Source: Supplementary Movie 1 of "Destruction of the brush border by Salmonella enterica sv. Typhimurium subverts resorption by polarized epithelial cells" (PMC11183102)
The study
The authors infect polarized epithelial cell layers from the apical side with Salmonella enterica serovar Typhimurium and test how effector proteins delivered by its SPI1 type III secretion system, mainly SopE and SopE2 (exchange factors acting on Rac1 and Cdc42), affect the apical surface, its actin and its uptake functions.

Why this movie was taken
To follow the apical side of living MDCK cells during infection. Host cells express Lifeact-eGFP (gray, F-actin); bacteria express mTagRFP or mCherry (red). Four panels, each a separate recording: top left SL WT (strain SL1344, has sopE and sopE2); top right SL ΔsopE; bottom left NCTC WT (strain NCTC12023, naturally has only sopE2); bottom right NCTC ΔsopE2 (neither). Spinning disc microscopy, shown as projections of z-stacks, started shortly after infection and lasting about 110 min. Each panel has its own clock (h:min:s.ms), and end times differ by a few minutes. Scale bars 5 µm.

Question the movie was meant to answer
What happens over time to apical F-actin and to the bacteria with each strain, and do the strains differ?

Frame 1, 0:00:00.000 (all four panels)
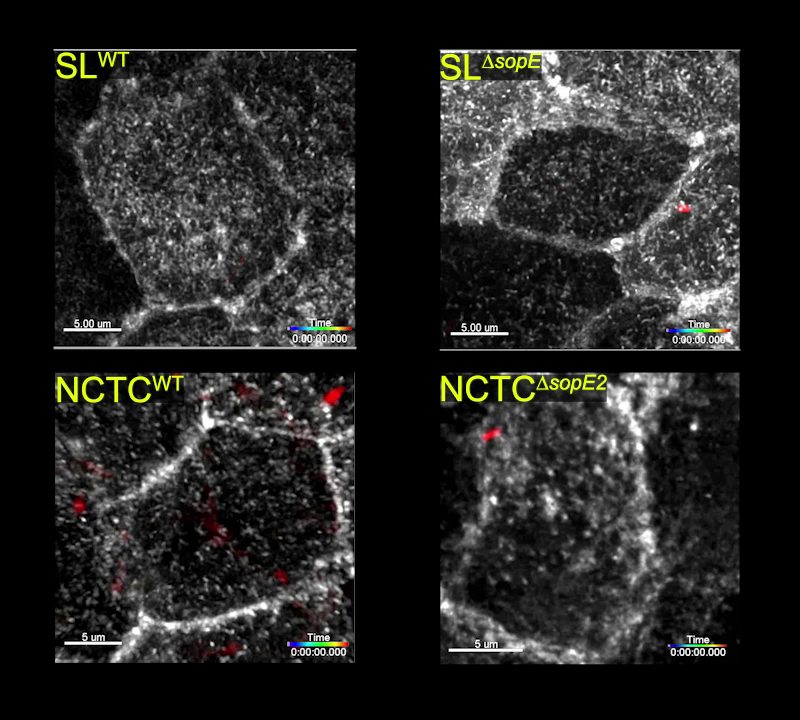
These MDCK cells form a polarized sheet seen from above. Each cell's apical face carries microvilli, short protrusions built on actin bundles and anchored in a cortical web, while an actin belt at the junctions joins it to its neighbours. Lifeact reports both: dense fine puncta and short strokes across the apical faces, most likely microvilli seen end-on or tilted, and brighter continuous lines along cell borders, thickest where several cells meet. Brightness differs sharply between adjacent cells, probably because they express different amounts of Lifeact, so each cell is best compared with itself over time.

Salmonella that docks on this surface can inject effectors through its SPI1 secretion system. SopE and SopE2 load Rac1 and Cdc42 with GTP, which in other work drives Arp2/3-dependent actin assembly and membrane ruffling that engulfs the bacterium. The four strains test how much of the apical response depends on having both exchange factors, SopE2 alone, or neither.

At this start the brush border looks intact in all four recordings, with no ruffle or actin focus around any bacterium. Compact, rod-like bacteria lie over the cells in three panels; SL WT shows only faint specks. The dimmer, diffuse bacterial-channel patches in NCTC WT may be moving or out-of-focus bacteria, or background. Contact alone does not establish that effectors have been delivered.

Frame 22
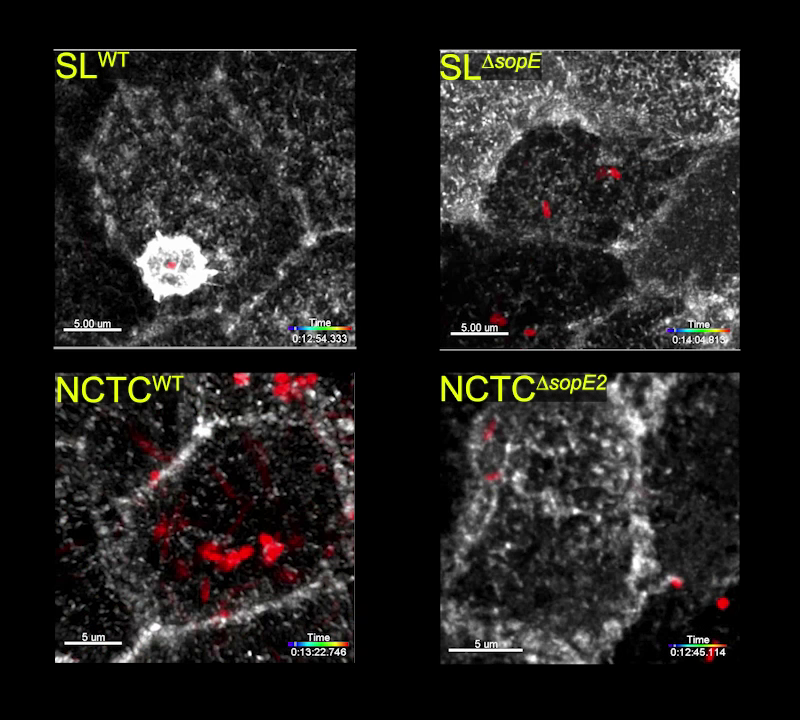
Around one SL WT Salmonella, the host cell rapidly builds a large actin ruffle. The bacterium is on the apical face by 9:50 and holds its place from about 10:27; actin first gathers around it at 11:41, and by 12:54 a spiky-edged F-actin ring about 6 µm across encloses it. A lag of about a minute after settling fits effector injection at the docking site, and similar lags are known for SL1344 on MDCK cells (PMC3167892). SopE and SopE2 probably activate Rac1 and Cdc42 locally, driving branched actin assembly that pushes the membrane up. The cell's microvillar signal starts to drop while its neighbour's stays level, so actin is probably being drawn into the ruffle.

SL ΔsopE also appears to trigger a ruffle. On the cell at the field's edge, beside bacteria that have lingered for several minutes, a saturating F-actin mass appears at about 9:11, shows at least 3 µm of itself by 11:38 and is shrinking by 14:04. Most of it may lie out of view, so this identity is only probable. Another neighbour loses its puncta for reasons the field does not show.

NCTC WT bacteria are numerous but keep changing position, suggesting near-surface swimming or brief contacts. One NCTC ΔsopE2 bacterium stays near the same spot, pivoting, without a ruffle so far.

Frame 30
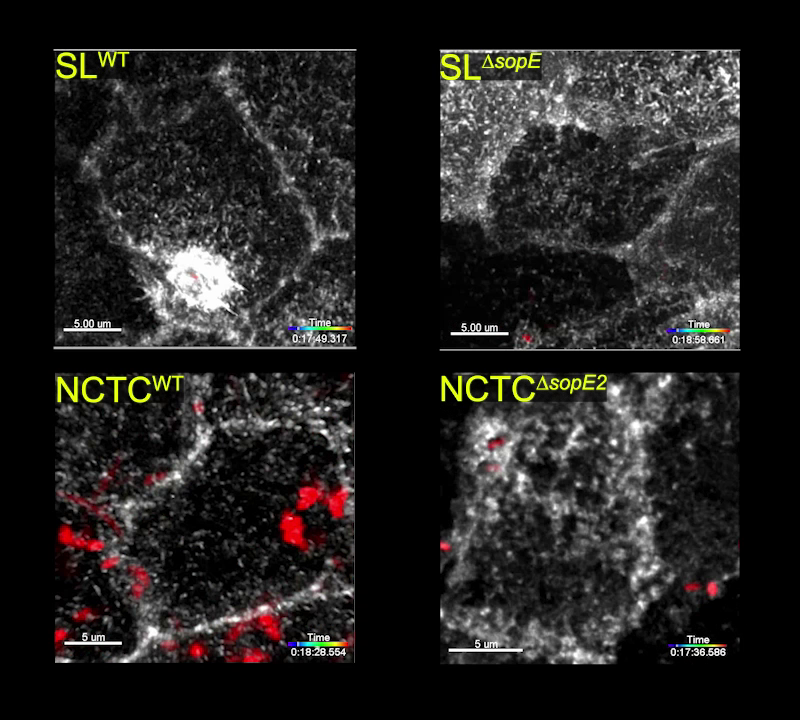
The SL WT ruffle spreads, then collapses, so the host's actin assembly is a burst rather than a lasting state. The folded membrane reaches nearly 10 µm, with a pointed extension, at 14:08 to 14:45, shrinks to a ring by 16:00 and leaves a bright, spiky mass about 6 µm wide at 17:49. Disassembly probably overtakes nucleation; SptP, another injected effector, is known to switch Rho GTPases off (PMC2724103). Microvillar signal across the same cell falls to about a quarter of its starting level by 15:22 and climbs back to about half by 17:49 while the neighbouring cell stays level. Competition for actin explains this better than focus or bleaching. Uptake is plausible but unproven from above.

Near the lower edge of the SL ΔsopE field, one bacterium raises an actin ring almost 3 µm wide at about 16 min. It thins by 17:45 while the bacterium remains there; SopE2 may suffice for this weaker response. The larger mass at the field's edge breaks into a granular patch.

Actin also nearly doubles around the stationary NCTC ΔsopE2 bacterium, forming a modest ring; SopB, which indirectly activates Rho GTPases in other work (PMC3167892), could contribute. NCTC WT bacteria keep relocating without ruffles.

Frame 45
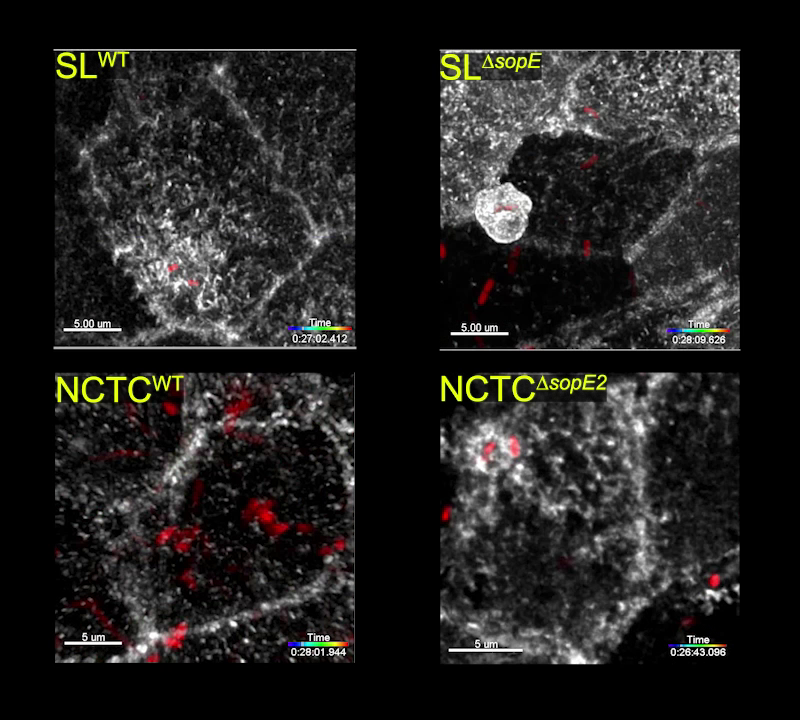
SopE is not needed for a large ruffle in full view: in SL ΔsopE, a bacterium reaches a corner where cells meet by about 22 min and pivots there with little visible response until at least 25:05. By 26:56 a small F-actin ring encloses it, and 73 seconds later a smooth, lobed ruffle about 5 µm across. The lag probably covers firm docking and effector injection, after which SopE2 could drive rapid assembly. Microvillar signal on the adjoining darker cell falls by about 40% meanwhile, while the brighter neighbours keep almost all of theirs, so the ruffle probably draws on that cell's actin.

In SL WT, the ruffle's spiky remnant lasts until about 20 min, then disperses into elongated, microvillus-like strokes still brighter than the surrounding apical face. A second bacterium joins the first there at about 22 min and raises no new ruffle.

In NCTC ΔsopE2, two rods now sit inside the modest actin ring. At the edge of the neighbouring dark cell, actin also gathers around another stationary bacterium from about 21 min and forms a bracket about 2 µm wide by 24 min. Without either exchange factor, docked bacteria therefore still provoke local, slow actin assembly. NCTC WT bacteria keep relocating over intact microvilli.

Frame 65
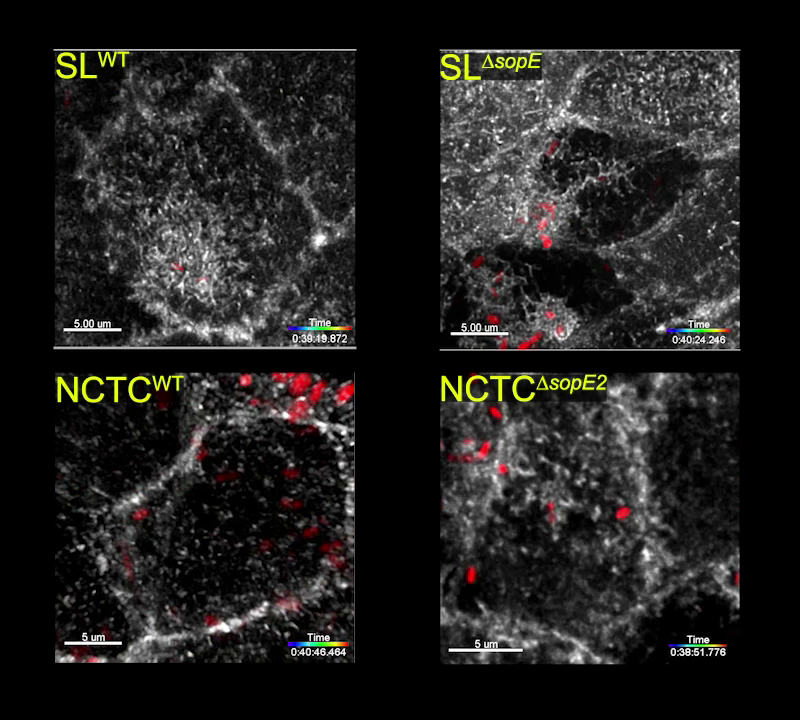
Without SopE, the SL ΔsopE host cells mount repeated, asynchronous ruffles, each a local burst at a docked bacterium. The corner ruffle persists past 30 min, then roughens and disperses by 40 min. A smaller spiky one, about 3 µm wide, appears on the cell below by 29:59 and collapses within about 2.5 min. Others form on the dark cell above (34 to 36 min) and near the lower edge (38:34 onward).

As these ruffles subside, long, branching-looking actin strands spread around the bacteria, replacing the short puncta. They resemble the reticular apical F-actin that follows Salmonella entry in other MDCK work, where it was credited to SopE (PMC10018140); here other effectors must suffice, and SopE2's preference for Cdc42, known from other work, could favour such strands. More bacteria gather at these sites; ruffles are known to stop near-surface swimmers (PMC3406100).

The SL WT patch still bears dense, elongated strokes around two bacteria, so apical remodelling outlasts the ruffle by over 20 minutes.

In NCTC ΔsopE2, the actin ring near the left border fades after about 33 min as bacteria accumulate, but the one at the dark cell's edge widens to about 3 µm around its bacterium by 30 min. A rod settles mid-cell from about 27 min without a ruffle. NCTC WT clusters come and go, also without ruffles.

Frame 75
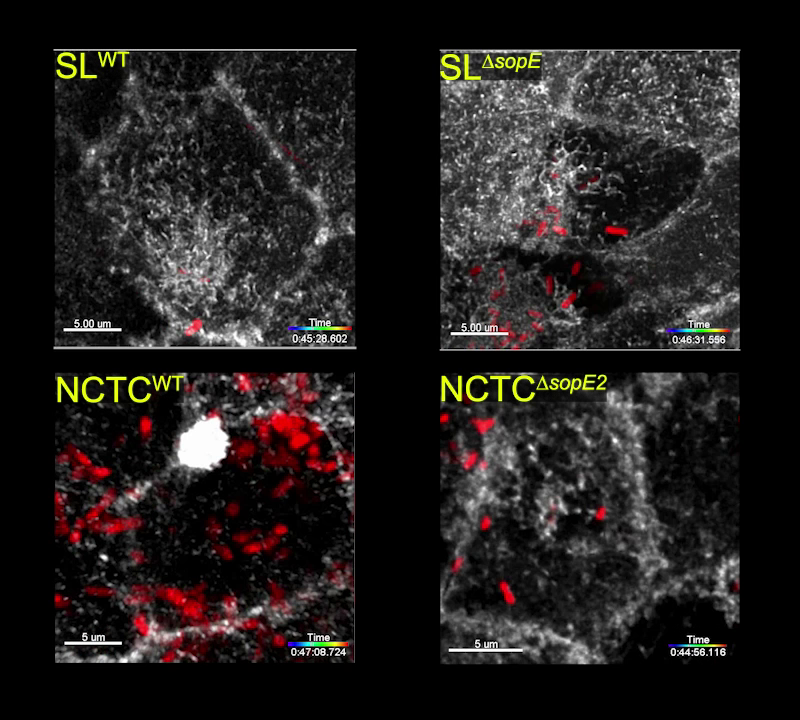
In NCTC WT, the host now builds a ruffle of its own, showing that this strain, with SopE2 alone, can trigger one. A compact, saturating F-actin mass starts on the border where cells meet at about 44:35, is about 3 µm across at 45:14, and widens to over 4 µm by 47:08. A bacterium had been at or near this spot earlier, so locally injected SopE2 probably drove Cdc42/Rac1-dependent assembly; the glare now mostly hides whether one lies inside, and a bleb from a dying cell is a weaker alternative. Microvillar signal over the adjoining cell halves as the mass grows, while neighbours keep theirs, which favours a ruffle. NCTC WT's earlier silence therefore reflected delay or rare productive docking; in other work, only about 25% of bacteria of this strain express SPI1 genes, against 60 to 65% of SL1344 (PMC3167892). More bacteria crowd the field at 47:08, though clusters here have been transient.

In SL ΔsopE, the ruffle near the lower edge has dispersed, and curled actin strands thicken around bacteria on the dark cell above. SL WT keeps its elongated strokes, so remodelling there persists. In NCTC ΔsopE2, the actin ring at the dark cell's edge persists, and faint actin begins to gather along the mid-cell rod.

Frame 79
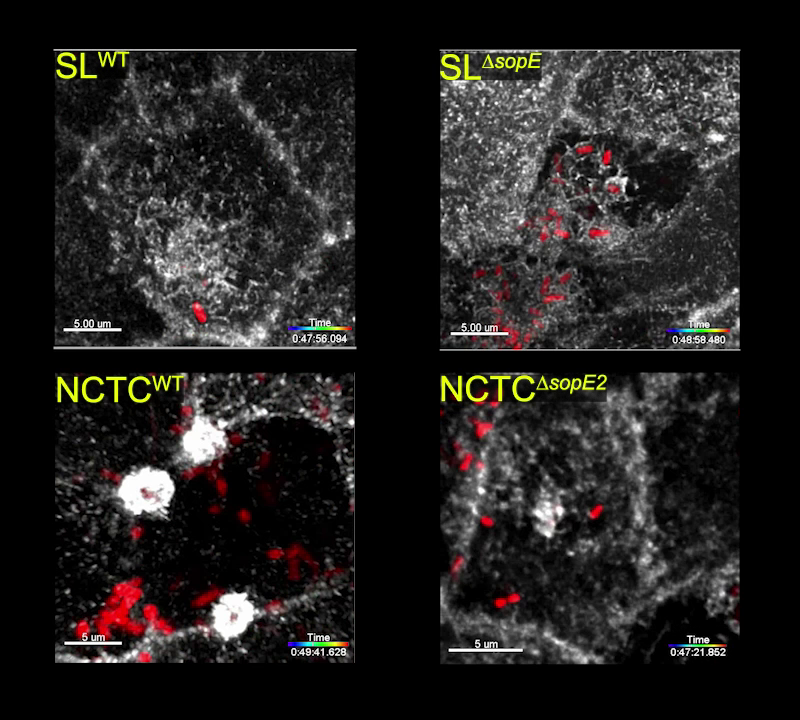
In NCTC WT, the host now ruffles at three separate junctional sites, so SopE2-dependent entry here looks delayed rather than rare. A second F-actin ring emerges on the border at 47:46, about 2 µm across, and widens to nearly 5 µm by 49:41; bacterial signal had sat at or near that spot for about ten minutes. A third is clear on the lower border by 48:25 and reaches about 3.5 µm. Bacterial signal inside the second ring supports bacterium-triggered ruffling. The first ruffle already dims and shrinks slightly, as its actin burst probably passes its peak. Over the same minutes the cell between these sites loses its brush border: its microvillar signal falls about 80% from its level at 44 min, while neighbouring cells keep theirs, so three ruffles probably exhaust its apical actin. Border sites may favour docking or actin assembly, but three events cannot settle that.

In NCTC ΔsopE2, a fresh actin patch grows to about 2 µm around the mid-cell rod that has sat there since about 27 min, a separate site from the faded ring near the left border. SopB remains a candidate cause.

SL ΔsopE cells form another compact actin focus at a bacterium on the dark cell, after a brief brightening beside the bacterium near its lower border. SL WT's elongated strokes persist.

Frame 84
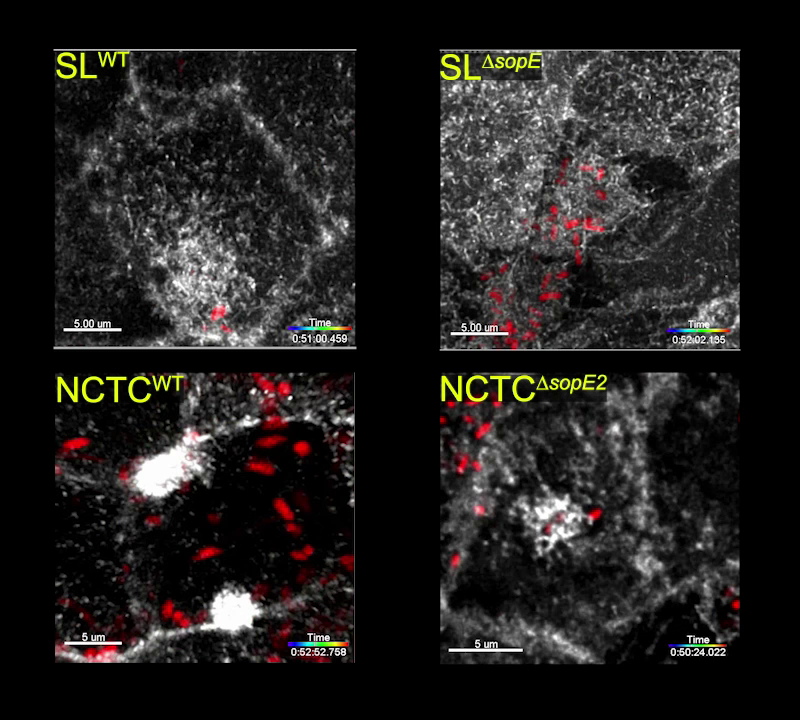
In NCTC ΔsopE2, the host now builds a true ruffle-like structure: over about three minutes the mid-cell actin patch expands from roughly 2 to over 4 µm, becoming a lacy mesh with bacterial signal inside and another rod at its edge. Neither SopE nor SopE2 is strictly needed. The rod waited about 20 minutes for this, far longer than the SL WT bacterium. SopB or SipA, each able to support some entry into polarized cells on its own in other work (PMC10018140), probably act more slowly, giving a looser mesh than the saturated NCTC WT ruffles.

In NCTC WT, the two neighbouring ruffles join into one elongated actin mass by about 51:36, as the second extends toward the dimming first. Bacterial signal emerges inside the first as it fades, which further weakens the bleb alternative. The lower ruffle stays bright, and the cell's apical face between them is now almost bare of microvillar signal.

The SL ΔsopE focus disperses within about a minute into loops of strands, then a finer mesh fills much of the dark cell's surface, resembling reticular actin. SL WT's remodelled patch becomes denser.

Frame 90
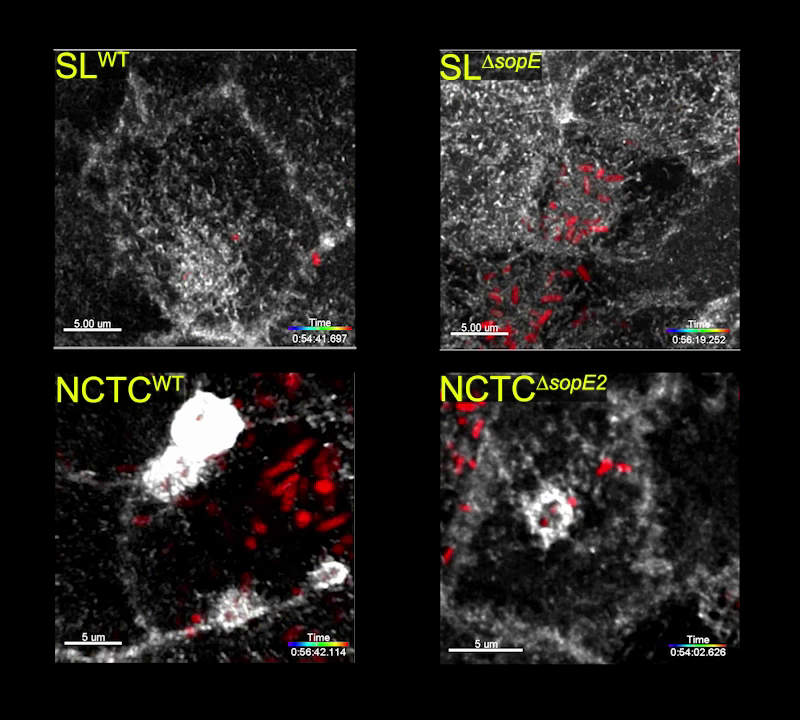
In NCTC WT, host ruffles now rise and decay in sequence along the cell borders, each probably a separate burst set off by a newly docked bacterium. Bacterial signal already sits at the corner beside the older mass when an actin knob appears there at 54:09; it swells to about 6.5 µm by 56:42, with faint bacterial signal in a small central gap. The cell across the upper border loses more than half its microvillar signal in those same minutes, so this ruffle probably draws on that neighbour, whose apical face had stayed intact until now. Meanwhile, the older mass dims and opens around bacterial signals, and the lower-border ruffle breaks into a granular patch. A fresh ring about 3 µm wide forms farther along that border by 56:42. Five border events strengthen the case for preferred junctional docking or assembly.

In NCTC ΔsopE2, the loose mesh tightens to a ring of about 3.5 µm around bacterial signals, while the edge rod joins its rim. This fits slower engulfment without either exchange factor, though entry is unproven.

SL WT's patch persists but thins after a conspicuous bacterium beside it moves off; two fainter bacterial signals stay inside and may sustain it. SL ΔsopE bacteria remain clustered on remodelled surfaces.

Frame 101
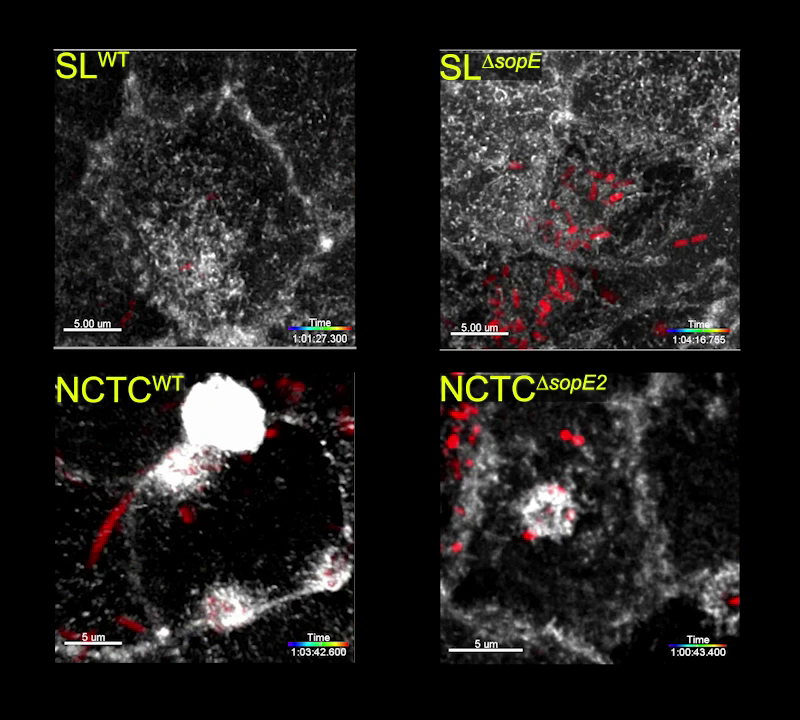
In NCTC WT, host actin assembly at an infection site can restart. The saturated corner mass shrinks to about 5 µm by 1:01:10, then swells to about 7 µm within 76 seconds. Bacteria crowd the adjoining border as it regrows, so newly docked Salmonella may be delivering more SopE2. The cell across the upper border loses its microvilli further as the mass stays large, falling to about a tenth of its signal at 54 min by 1:03. A passive bleb would not readily explain that, so a ruffle is more likely despite the smooth, rounded outline. The granular lower-border patch also brightens again by 59:15. The newer ring there widens, then loosens around bacterial signals.

The NCTC ΔsopE2 ring stays about 4 µm across for nearly seven minutes, far steadier than the SL WT ruffle. Another bacterium reaches its rim by 58:18, and the mesh then fills in around several bacterial signals. At the neighbouring dark cell's edge, the older ring has spread into a second lacy mesh over 3 µm wide around several bacteria. Persistent signalling by other effectors, perhaps SopB, could sustain both.

SL WT's remodelled patch persists as finer, shorter texture. SL ΔsopE bacteria hold their places among curled strands, consistent with firm attachment or uptake, and pack more tightly on the lower cell.

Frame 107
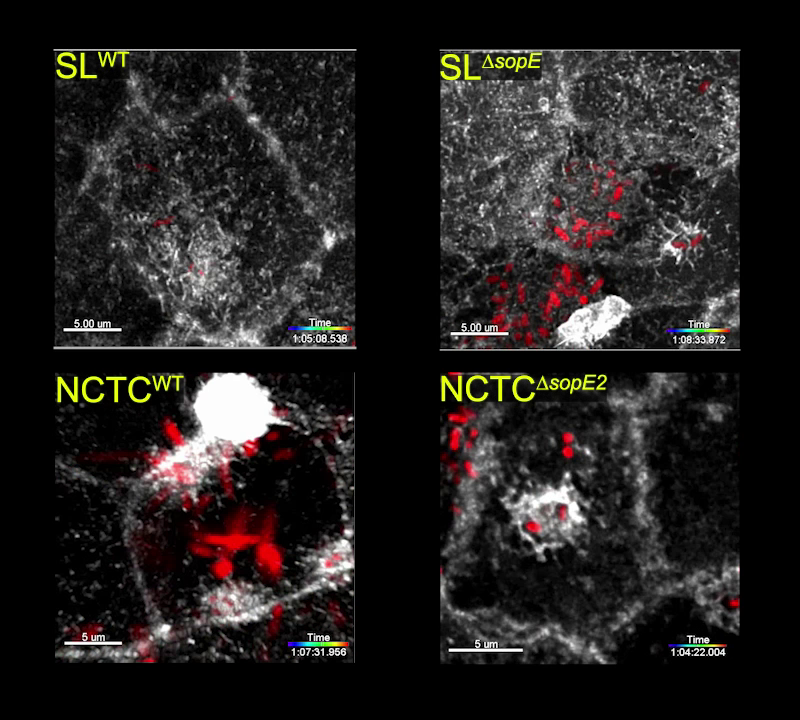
In SL ΔsopE, the host makes two distinct actin structures almost at once, so a single strain can produce more than one protrusion type. Near the lower border, a spot just over 1 µm wide at 1:06:06 becomes a compact, folded ruffle over 5 µm across within 75 seconds, beside bacteria on that cell. Meanwhile, two end-to-end rods that had little actin around them at 1:04:16 acquire a star of radiating spikes. SopE2's preference for Cdc42 could favour such filopodia-like bundles, while stronger Rac1 activation might favour sheets; effector dose or the host cell's state may set the balance.

The NCTC ΔsopE2 ring, steady until now, expands to about 5 µm and frays into short projections, leaving the former rim bacterium inside the mesh. That supports slow enclosure, though not completed entry.

The NCTC WT corner mass barely changes, unlike the faster-decaying ruffles, and the apical face of the neighbour across the upper border stays nearly bare beside it, as expected while a ruffle still holds that cell's actin. The lower-border patch loosens and dims. The SL WT patch persists, still bearing elongated strokes.

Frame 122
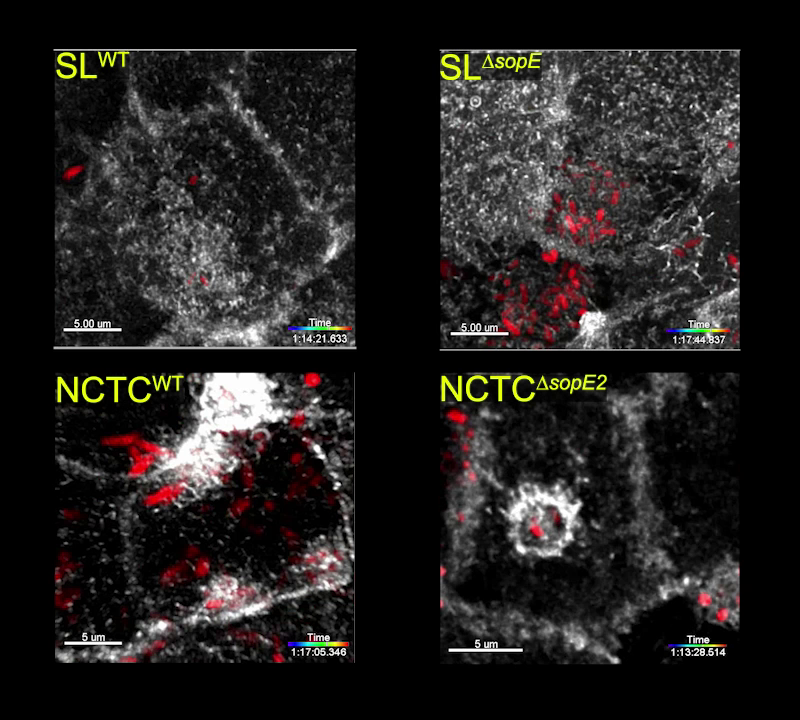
In NCTC WT, the corner mass proves to be a long-lived ruffle. Still smooth at 1:08:48, it becomes folded by 1:10:43 and by 1:17:05 is an open actin mesh with bacterial signal inside. Actin texture returns to the bare neighbour beside it as the mass opens, as if actin were being released. Its slow dispersal probably reflects sustained SopE2 input from several bacteria.

In SL ΔsopE, the folded ruffle shrinks to about 2 µm within roughly five minutes, while the neighbouring star thins into fewer, longer strands around its bacteria. This difference fits a fast-turnover branched network beside more stable bundles. The crowded cells gain few further bacteria over these minutes, so recruitment has slowed.

The NCTC ΔsopE2 mesh consolidates into a ring about 5 µm across with a cleared centre holding bacterial signals, as if actin has shifted to the rim of a cup. The second mesh, at the dark cell's edge, also stays bright around its bacteria. Rods passing near the central ring raise no ruffles of their own.

SL WT's elongated strokes give way to finer puncta around two bacterial signals, consistent with gradual microvillar recovery, though focus may contribute.

